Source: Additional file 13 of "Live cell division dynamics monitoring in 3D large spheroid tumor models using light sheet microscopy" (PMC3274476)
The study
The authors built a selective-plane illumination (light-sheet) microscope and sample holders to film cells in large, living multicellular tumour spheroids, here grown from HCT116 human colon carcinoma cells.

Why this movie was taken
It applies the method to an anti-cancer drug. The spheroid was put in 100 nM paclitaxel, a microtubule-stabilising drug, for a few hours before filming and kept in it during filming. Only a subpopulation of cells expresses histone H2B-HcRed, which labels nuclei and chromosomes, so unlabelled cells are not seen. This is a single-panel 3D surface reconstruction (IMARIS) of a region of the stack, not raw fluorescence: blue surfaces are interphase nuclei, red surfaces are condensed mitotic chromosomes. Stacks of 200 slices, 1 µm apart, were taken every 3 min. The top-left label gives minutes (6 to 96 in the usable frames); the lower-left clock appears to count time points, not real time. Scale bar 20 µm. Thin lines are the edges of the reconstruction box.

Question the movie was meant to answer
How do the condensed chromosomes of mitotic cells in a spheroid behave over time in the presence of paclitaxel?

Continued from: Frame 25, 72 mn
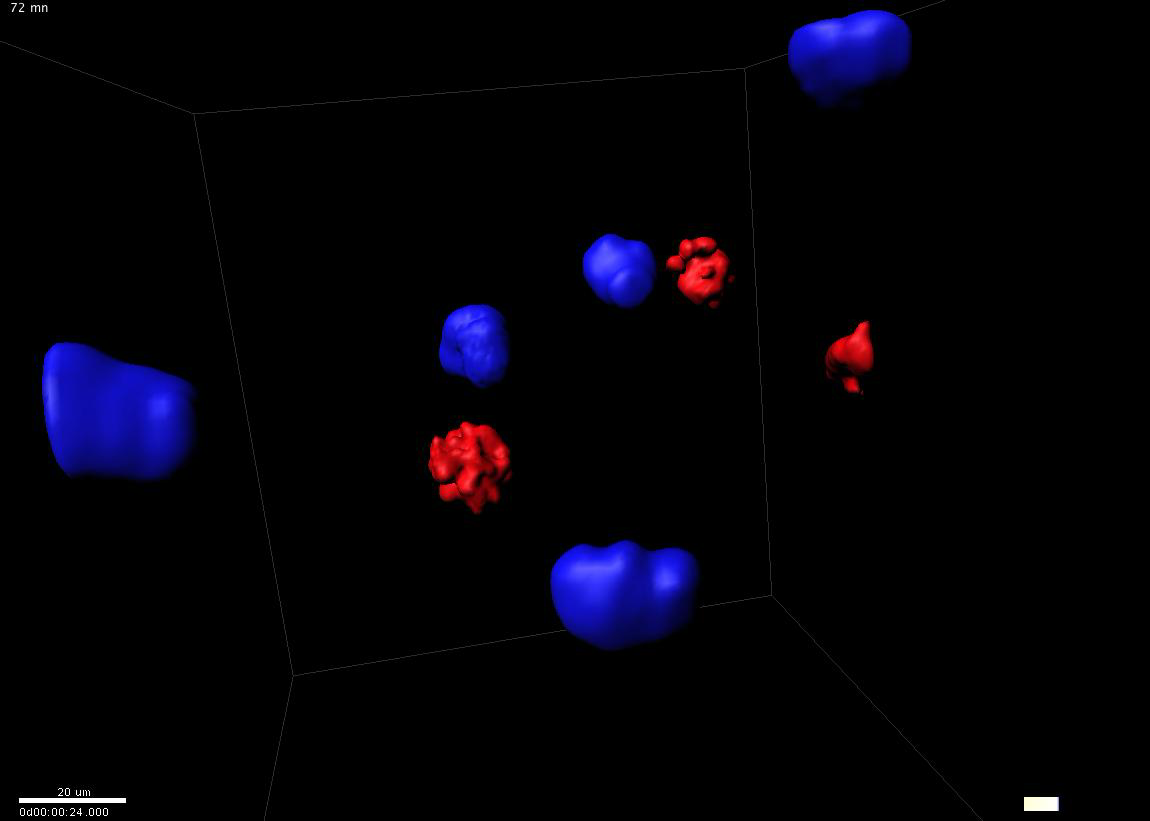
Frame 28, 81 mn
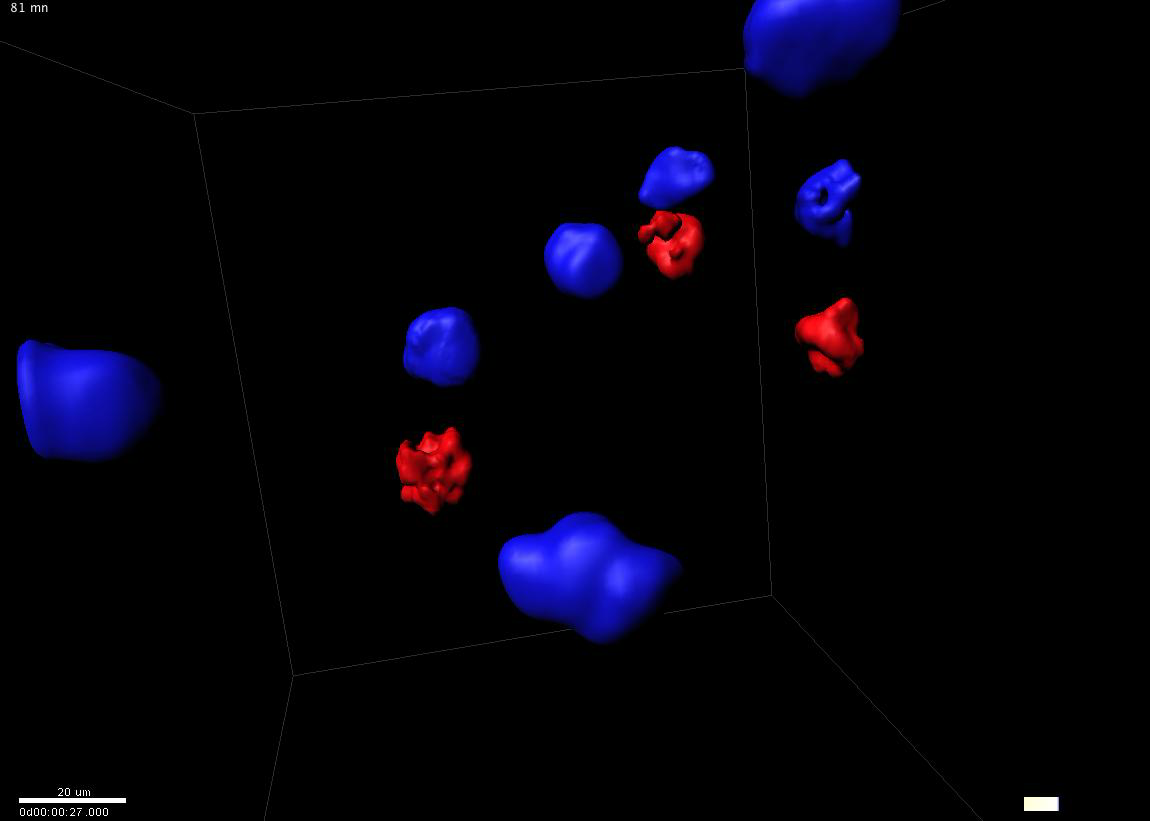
All three labelled mitotic cells remain arrested after 75 minutes of viewing: each keeps condensed chromatin, with no plate and no equal sister sets.

The clearest chromosome movement is in the ring cell. The knobbly group that stood off the rim at 72 minutes becomes better set off by a cleft, while the rest stays around a hollow. The group is much smaller than the main mass and still seems joined at one side by 81 minutes, so this is not anaphase; a few chromosomes are probably held by a separate aster. The third cell's surface thins to an open mesh at 75 minutes and then refills, but the companion projection shows a steady ball, so the thinning is lost detection. In that projection its chromatin becomes uneven by 81 minutes, with a dense cluster on one side and a thinner bar on the other.

The far-side cell falls to a scrap at 75 minutes and returns 3 minutes later as a lobed mass. It lies across the edge of the imaged field, so drift and weak detection explain this, not death. Two interphase surfaces that appear, one perforated, are nuclei the projection already showed; the perforated one is the flanking nucleus that clumped at 18 min, its chromatin now granular. Neither is a daughter.

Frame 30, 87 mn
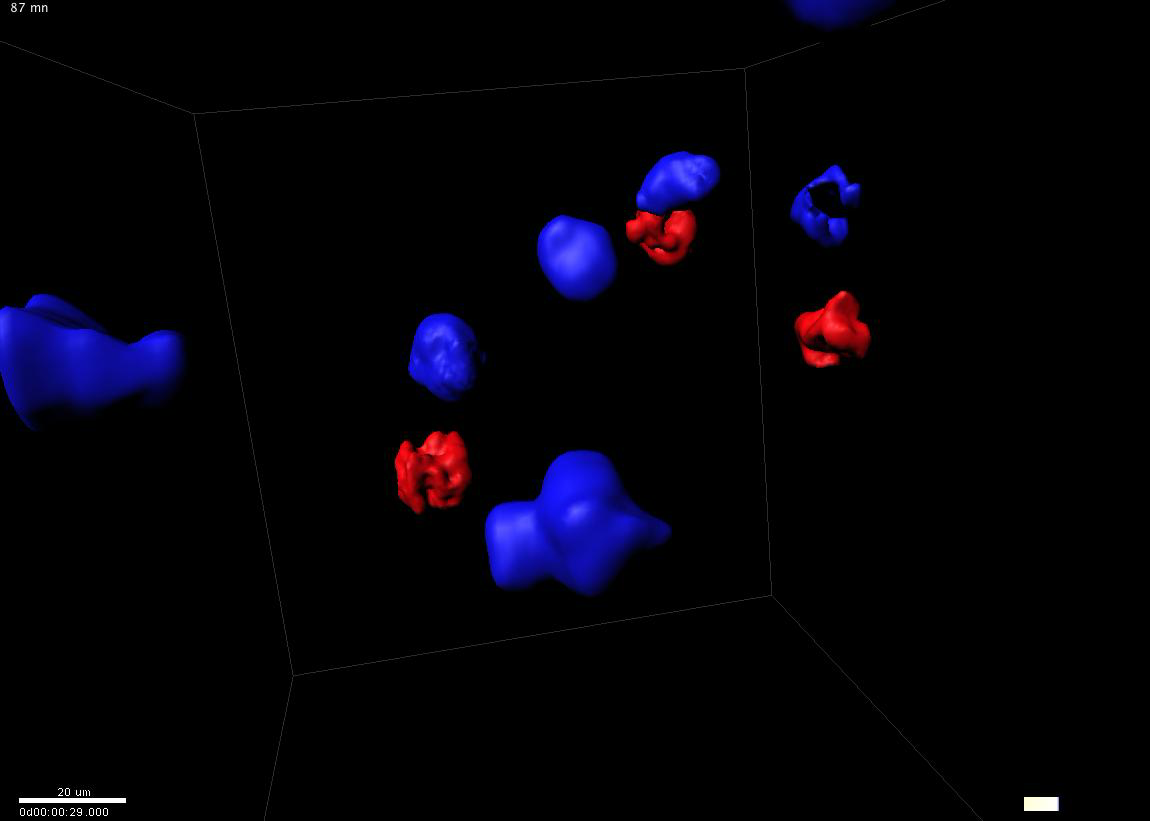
All three labelled mitotic cells remain arrested after 81 minutes of viewing, their chromatin condensed and still without a plate or two sister sets. In the ring cell, the rim group that was set off by a cleft does not move away. By 87 minutes it is a knob on one end of a curved, open band, partly hidden by the neighbouring interphase nucleus. This further weakens any reading of it as anaphase; stabilised microtubules probably hold those chromosomes at the edge.

The third cell's surface opens and refills, but in the companion projection its chromatin keeps a dense cluster on one side and a bar opposite. Their spacing stays constant at about half the cell's width or a little more, and separating anaphase sets would move apart, so this is a held arrangement, perhaps around two unequal groups of microtubules. The far-side cell shows diverging lobes around a deep recess, consistent with chromosomes shared among several poles, although the field edge cuts off part of it.

The large lobed interphase surface stays lobed throughout. In other paclitaxel-treated HCT116 cells, leaving arrest can produce large multinucleated cells (PMC5081682), but we saw no such exit, and this nucleus is only a blur in the projection, so poor resolution or merged nuclei are likelier.

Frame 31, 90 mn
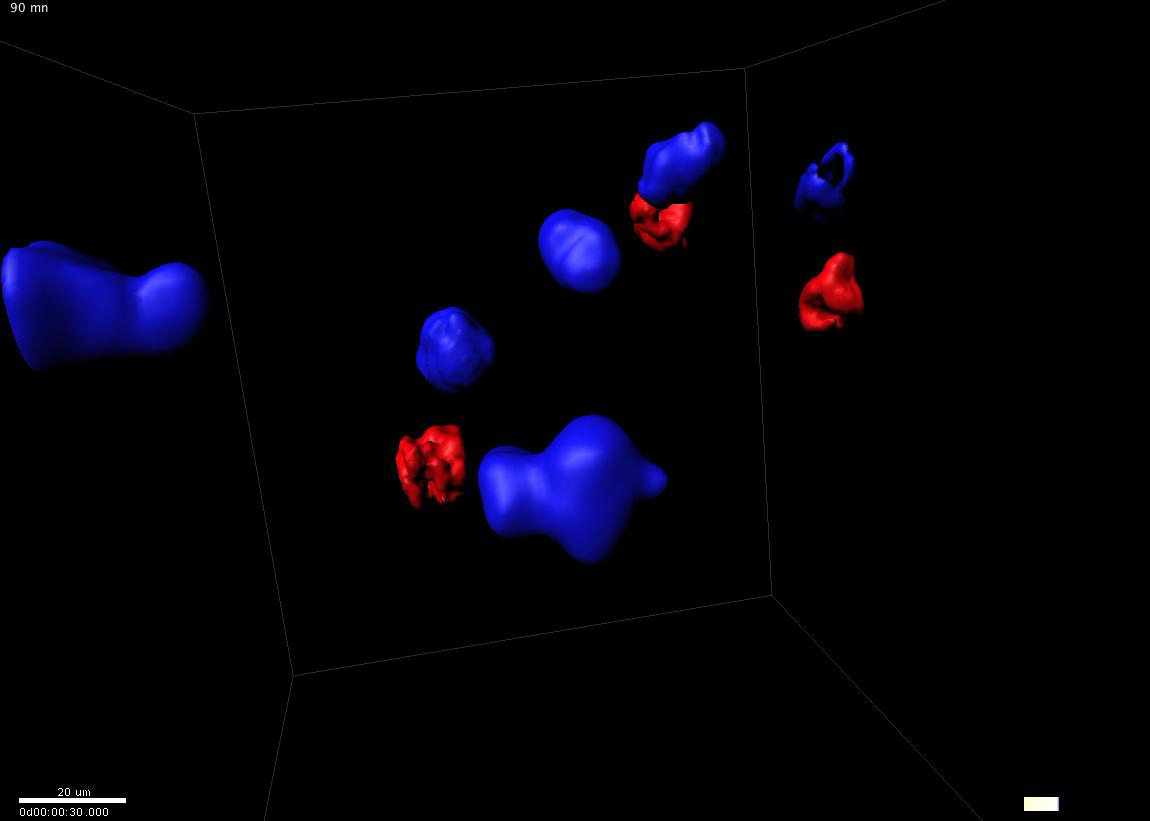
All three labelled mitotic cells remain arrested after 84 minutes of viewing, with condensed chromatin, no plate and no sister sets, so these 3 minutes add little.

In the ring cell, the knob at the band's end is no longer distinct on the surface, and the chromosomes form a broader curve around the hollow. The neighbouring interphase nucleus covers that part, and the companion projection, from another direction, still shows the small body beside the ring, so its chromosomes have not rejoined the main mass. Holding a few chromosomes apart for this long fits a separate aster, though the poles are unseen. A tiny piece at the opposite rim may be a stray chromosome or a surface remnant.

The far-side cell keeps its projecting lobe and deep recess; its loss of breadth on one side is on the side cut by the field edge. The third cell's surface frays at one end, but its two-sided chromatin is unchanged in the projection. The labelled nuclei and mitotic chromatin mostly shift the same way, most simply spheroid or stage drift, not independent cell migration.

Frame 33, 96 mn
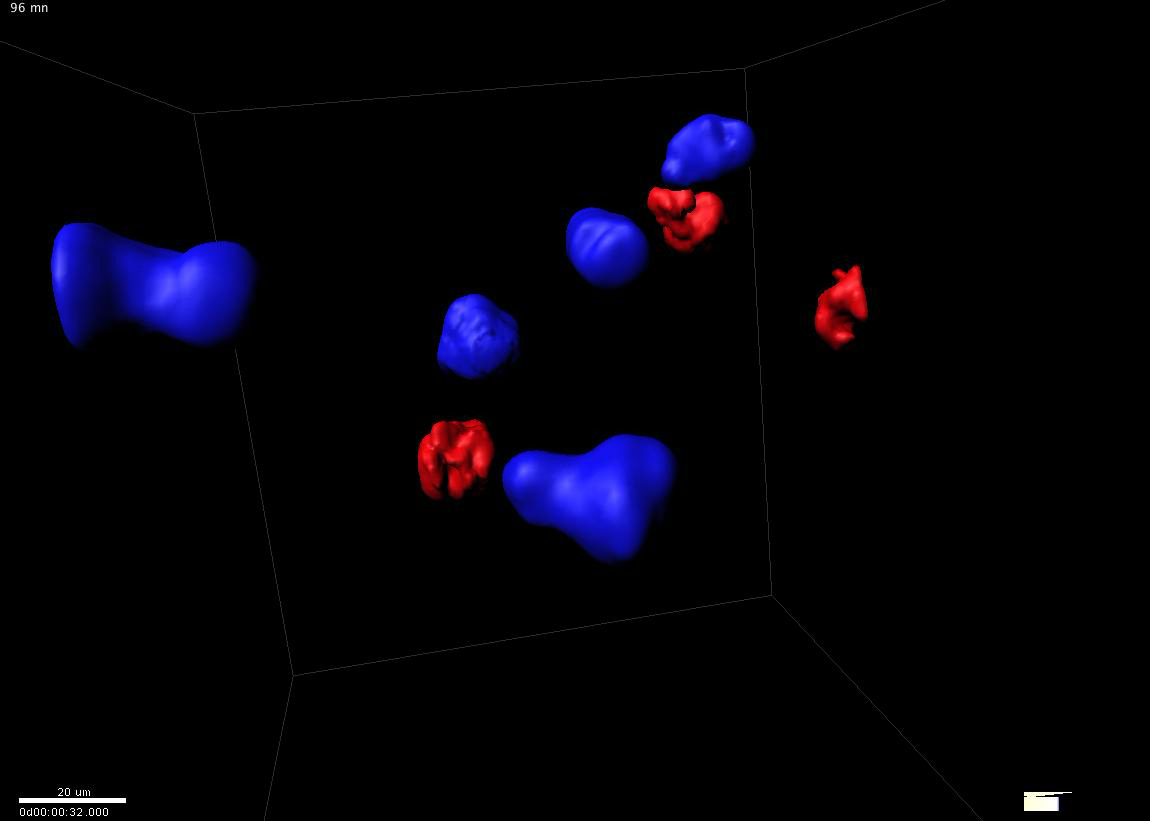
All three labelled mitotic cells end the usable recording still arrested: after 90 minutes of viewing, none has formed a stable plate, entered anaphase, visibly slipped back to interphase or fragmented as in death. The third cell entered mitosis at the start, so it has spent at least 90 minutes there, about four times the normal HCT116 duration (PMC2719800). Paclitaxel does not freeze the chromosomes; it leaves them moving locally without productive alignment, probably because damped microtubules cannot satisfy the checkpoint.

In the ring cell, the rim group is distinct again by 96 minutes, cleft from a larger curved mass but joined at its base. The third cell's chromatin fills into thick, finger-like lobes around a cleft. In the companion projection these are the dense cluster and opposite bar, with material between them and a spacing that has not grown, so the cleft is not early anaphase. The far-side cell narrows to a notched curve with a forked tip, but the field edge now removes much of it, so its shape cannot be judged.

The perforated flanking nucleus disappears as it drifts across the same edge. In cultured HCT116 cells at this dose, arrest lasts many hours and ends in death or slippage (PMC5081682), so fate remains unanswered here.

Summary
In mitosis, dynamic microtubules capture kinetochores and align chromosomes, and the spindle checkpoint blocks APC/C-Cdc20 until attachment is complete. Paclitaxel damps microtubule dynamics, so attachments stay faulty and anaphase is withheld. Two labelled HCT116 cells were already condensed at 0 min; the third was a smooth nucleus at 0 and 3 min and a crescent of condensed chromosomes at 6, so its mitotic entry was caught. All three stayed condensed through 96 min, without a stable plate, anaphase, exit or death.

The chromosomes kept rearranging locally. The third cell's crescent closed into a block by 18 min and a ball by 39, and from 81 min showed a dense cluster opposite a thin bar at constant spacing. The far-side cell went from a notched mass to diverging arms by 42 min, largely kept until 66. The ring cell kept a ring around a hollow for most of the recording and carried a small separate group from 63–72 min, still joined at its base at 96. The time points labelled 36 and 69 min repeat the 15 and 48 min stacks and carry no new information. The ring cell's scrap at 54 min was a detection failure; the far-side cell's shrinkage from 72 min came with its drift across the field edge. One flanking interphase nucleus clumped abruptly between 15 and 18 min, by mitotic entry or death; its fate is unclear.

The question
In these three cells, chromosomes remain condensed and mobile for 90 minutes but neither align stably nor separate. The movie answers clearly for this interval, as the views at 6, 30, 60, 81 and 96 min show, and only partly for paclitaxel's action in general. Untreated HCT116 cells in culture take 23 ± 6 min from rounding to anaphase (PMC2719800), and a prometaphase cell in the authors' untreated spheroid separated within about 21 min, so arrest is well supported. It is timed from entry only for the third cell, and the view jumps at that moment. Checkpoint signalling and spindle shape are inferred. The movie covers three cells and the opening of an arrest that lasts many hours in cultured HCT116 at this dose (PMC5081682). Surface thresholding makes fine shape changes unreliable unless the companion projection of the same stacks shows them.

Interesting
First, the three cells keep different chromosome arrangements: a long-lived ring, branched arms and a two-sided cluster. They may have different numbers of poles or asters. I am fairly confident the arrangements differ, since the projection shows them too, but not of the cause. Imaging tubulin, pericentrin and kinetochores together would test it.

Second, the newly entered cell closes its crescent within minutes despite the drug. Dynein may drive this, as it does in rosettes, which form normally in taxol-treated HeLa cells (PMC5832872), leaving the later, turnover-dependent steps to fail. I am moderately confident of the movement and less of the motor. Tracking kinetochores in raw stacks from mitotic entry, with and without dynein inhibition, would test it.

Third, three of about thirteen reconstructed nuclei are mitotic at 6 min, which might suggest accumulation in arrest, but the projection shows many more dim labelled nuclei that were not reconstructed, and the field was probably chosen for mitoses. My confidence is low. Lower paclitaxel levels, as in patient tumours, can cause multipolar divisions without arrest (PMC10602348), so mitotic fraction and division outcome against depth, dose and time, compared with untreated spheroids, would show which regime applies inside a spheroid.

